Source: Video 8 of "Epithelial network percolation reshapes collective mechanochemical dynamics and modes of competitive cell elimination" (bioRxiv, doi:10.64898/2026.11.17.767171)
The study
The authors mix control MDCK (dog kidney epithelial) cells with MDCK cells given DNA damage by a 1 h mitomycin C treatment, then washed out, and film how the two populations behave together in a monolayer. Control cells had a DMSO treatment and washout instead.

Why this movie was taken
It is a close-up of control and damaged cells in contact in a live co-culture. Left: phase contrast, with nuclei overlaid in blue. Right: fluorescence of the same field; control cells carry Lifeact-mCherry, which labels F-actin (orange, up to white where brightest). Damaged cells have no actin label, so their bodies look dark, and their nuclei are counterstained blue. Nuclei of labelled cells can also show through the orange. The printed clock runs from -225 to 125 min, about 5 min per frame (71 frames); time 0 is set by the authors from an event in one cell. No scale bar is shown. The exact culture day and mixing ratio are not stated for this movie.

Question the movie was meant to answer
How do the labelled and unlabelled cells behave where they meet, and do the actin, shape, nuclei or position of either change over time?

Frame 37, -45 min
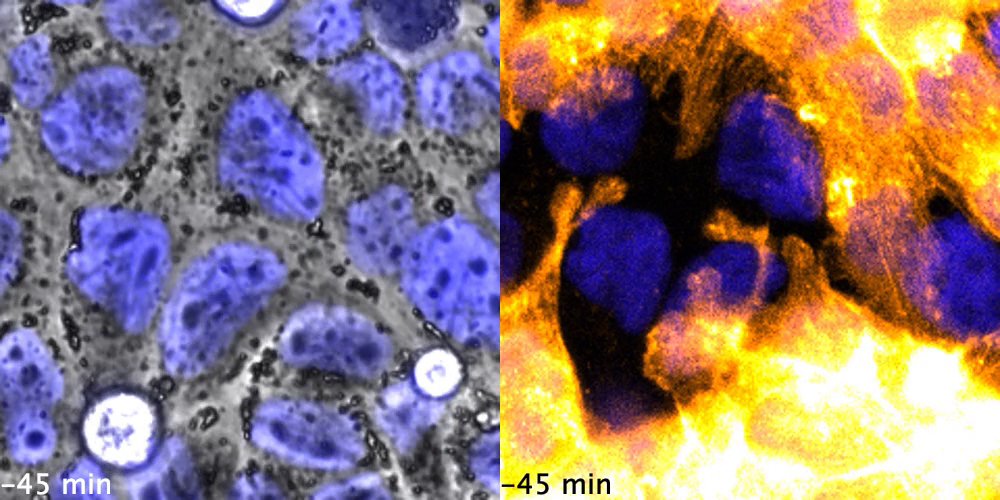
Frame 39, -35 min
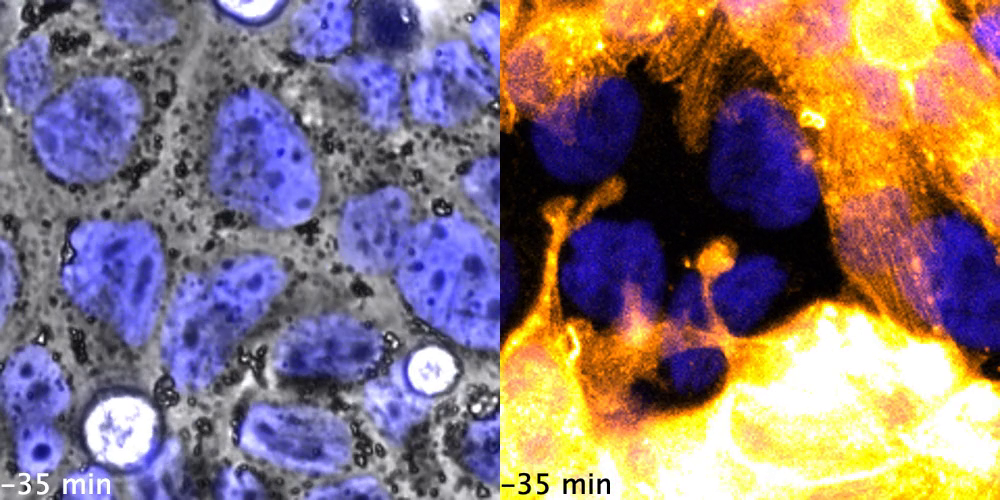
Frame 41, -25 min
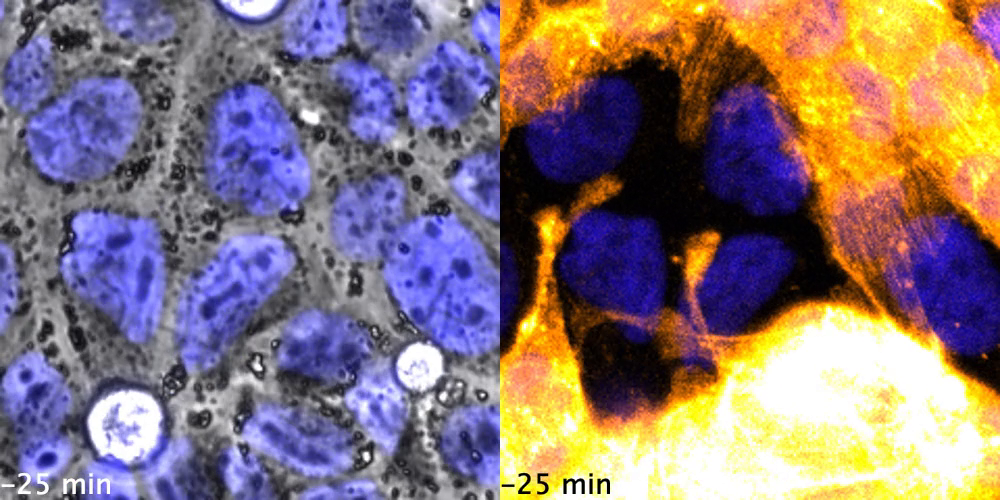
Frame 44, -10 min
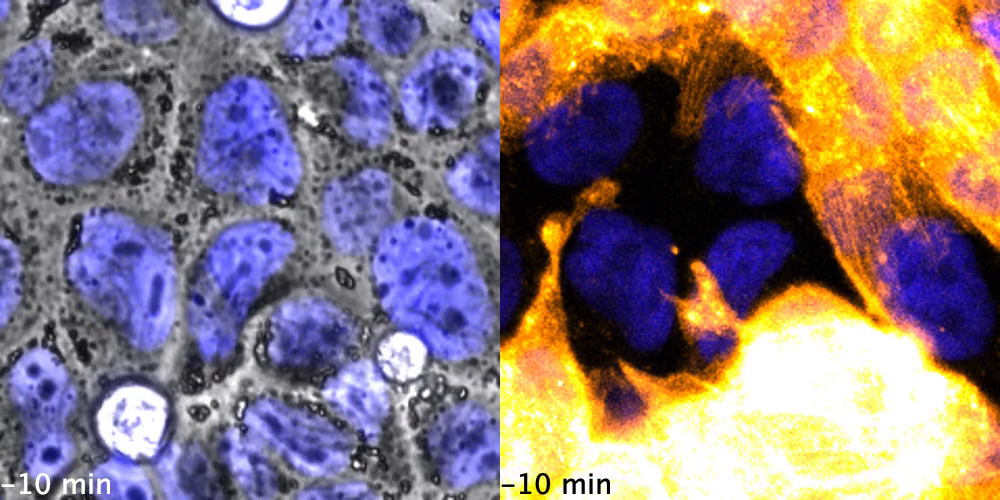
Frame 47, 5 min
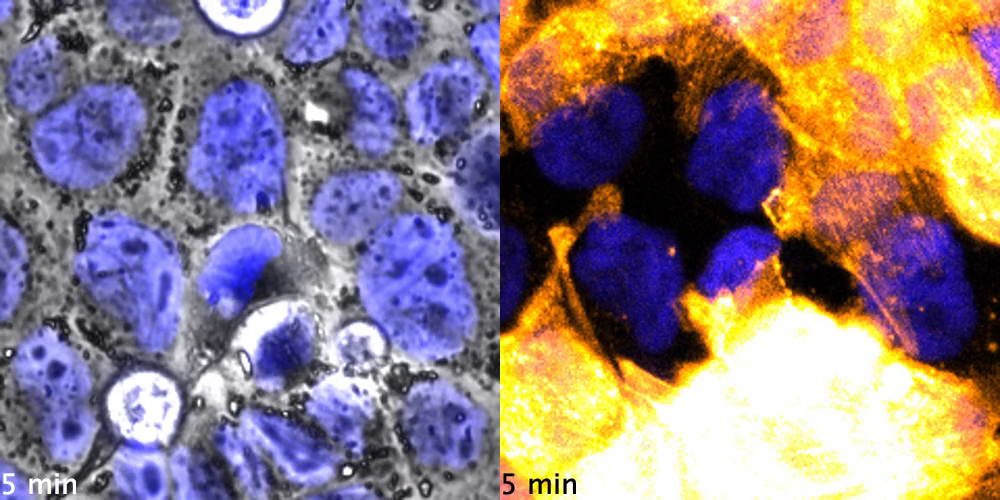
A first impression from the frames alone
The damaged nucleus that later collapses is first repeatedly indented, then pinched exactly under or over a control-cell stump. Seen: after the control surge (-45 to -35 min) the nucleus is notched, partly recovers by -25 min, then from -15 to -5 min is constricted into a broad end and a small lobe where the control stump crosses. By 0 min it compacts, and by 5 min the lobe beyond the stump has been drawn in. Phase contrast shows one nucleus throughout, though actin overlay exaggerates the apparent split. Inference: the arm or a basal lamellipodium may load the damaged cell before it commits to leaving. Equally, a cell already contracting or detaching may let the arm advance. Deformation before collapse is unusual because extrusion is mostly described as starting within the dying cell.

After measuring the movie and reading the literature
Neighbour's arm dents damaged nucleus before it shrinks
In one damaged cell that was pushed out, a healthy neighbour's arm lay across a dented nucleus for the last 15 minutes before it shrank, but two of the three nuclei clearly dented this way stayed in place, and the paper already reports such denting.

The decisive test, z-stacks over many arm contacts with known fates, cannot be run on these movies. What follows concerns one elimination and four damaged nuclei.

When control MDCK cells meet DNA-damaged ones they send actin-rich arms among them. The first reader saw one damaged nucleus notched, partly recovered, then pinched by an arm before collapse. The nuclear stain appears in both panels and can be read without the orange; the two agree. Read so, the nucleus is never split and has almost no waist. The dramatic notch is mostly orange covering blue. The earlier indentation and its recovery are at the edge of what misplaced actin outlines give.

The last episode is real. From -15 to -5 min nuclear signal under the stump falls to 0.59-0.63 of that outside, below a null limit of 0.73-0.77, in a patch that follows the stump. Before the actin covered it the same patch read 0.89-1.04, and in frame 38 strong actin lay over it without dimming, so overlap alone is not the cause. An arm-made dent is the best reading; thinning and the arm lying below are inferred.

Does a dent commit a cell to leave? Of three nuclei clearly dented, one left. The left nucleus fell to 0.68 and was back to 0.96 a frame later. The upper fell from about 0.82 to 0.59 and returned to near its baseline when the arm went, although it also read 0.62 once with no actin, which shows the noise. A fourth nucleus was mixed. The survivors' dents were smaller and did not span the nucleus, so this is not the equal-dent refutation the first reader asked for. Nor does early shrinkage mark the target: its 20% area fall is matched by 13-23% falls elsewhere. A cell already detaching, or a push from the neighbour rounding beside it, remains possible.

None of four other movies opened shows a comparable event, and the automatic test failed on the visible case, so they are uninformative.

The paper already has the finding. Its text says arms extend beneath damaged cells and locally deform their nuclei, with shrinkage during arm retraction. Figure 5C' shows it in z, and Figure 5E outlines this same nucleus through this sequence. Figure S6 adds no dent measurement. Basal extensions beneath dying MDCK cells are known after laser-induced death (PMC7810754). What remains is a small caution: dents can reverse in cells that stay.

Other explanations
1. Orange masking only: explains the apparent notch and split, but not the dim patch in the actin-free panel. As whole account 0.05.
2. The damaged cell was already contracting or detaching and the arm or the nucleus shifted into the space: not excluded. The early area fall that might support it is not unusual. As the cause of collapse 0.45; compatible with a real dent.
3. Nucleus lifted or tilted out of the imaged plane by the arm or by detachment: cannot be separated without z; the arm-shaped outline argues against tilt alone. 0.1.
4. Chromatin texture, folds or nucleoli: give part of the upper nucleus's baseline of about 0.8 and perhaps its 0.62 at frame 40 without actin; they do not explain the rapid changes as arms arrive and leave. 0.05.
5. The labelled neighbour that rounds beside it in frames 42-48 pushed or pulled the cell: timing fits, untested. As contributor to collapse 0.3.

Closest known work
Source preprint 10.64898/2026.11.17.767171 (opened): nearest. Same cell, dent and link to shrinkage; what is left is only a dent time course and two dented nuclei that stayed. PMC7810754 (opened passages): MDCK neighbours extend basal lamellipodia and seal beneath a dying cell within 30 min of laser induction, before apical closure; same basal action, but death is induced first and no arm-shaped nuclear dent appears in the passages read. Openings only, not opened: PMC5520696 (neighbours envelop Drosophila polar cells before extrusion); PMC13522565 (zebrafish epithelium clearing apoptotic cells); PMC13382627 and PMC8137148 (epithelial competition, no arms mentioned).

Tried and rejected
Lateral pinch by solidity and width: not found. Early area decline as a special feature of the target: withdrawn, since other nuclei fall 13-23%. My earlier statement that survivors had similarly deep dents: withdrawn, since they were smaller and shallower. The upper nucleus's 'return to 1.0-1.1' in a check was measured under different actin; the patch itself returns to about its own 0.8 baseline. Long-axis profiles in the upper nucleus are inconsistent (r -0.48 to 0.53). Pooled rotated-null test fails on the visible case and is discarded. Segmentation after frame 46 is spoiled by halos and merging. One literature query returned mostly metalworking.

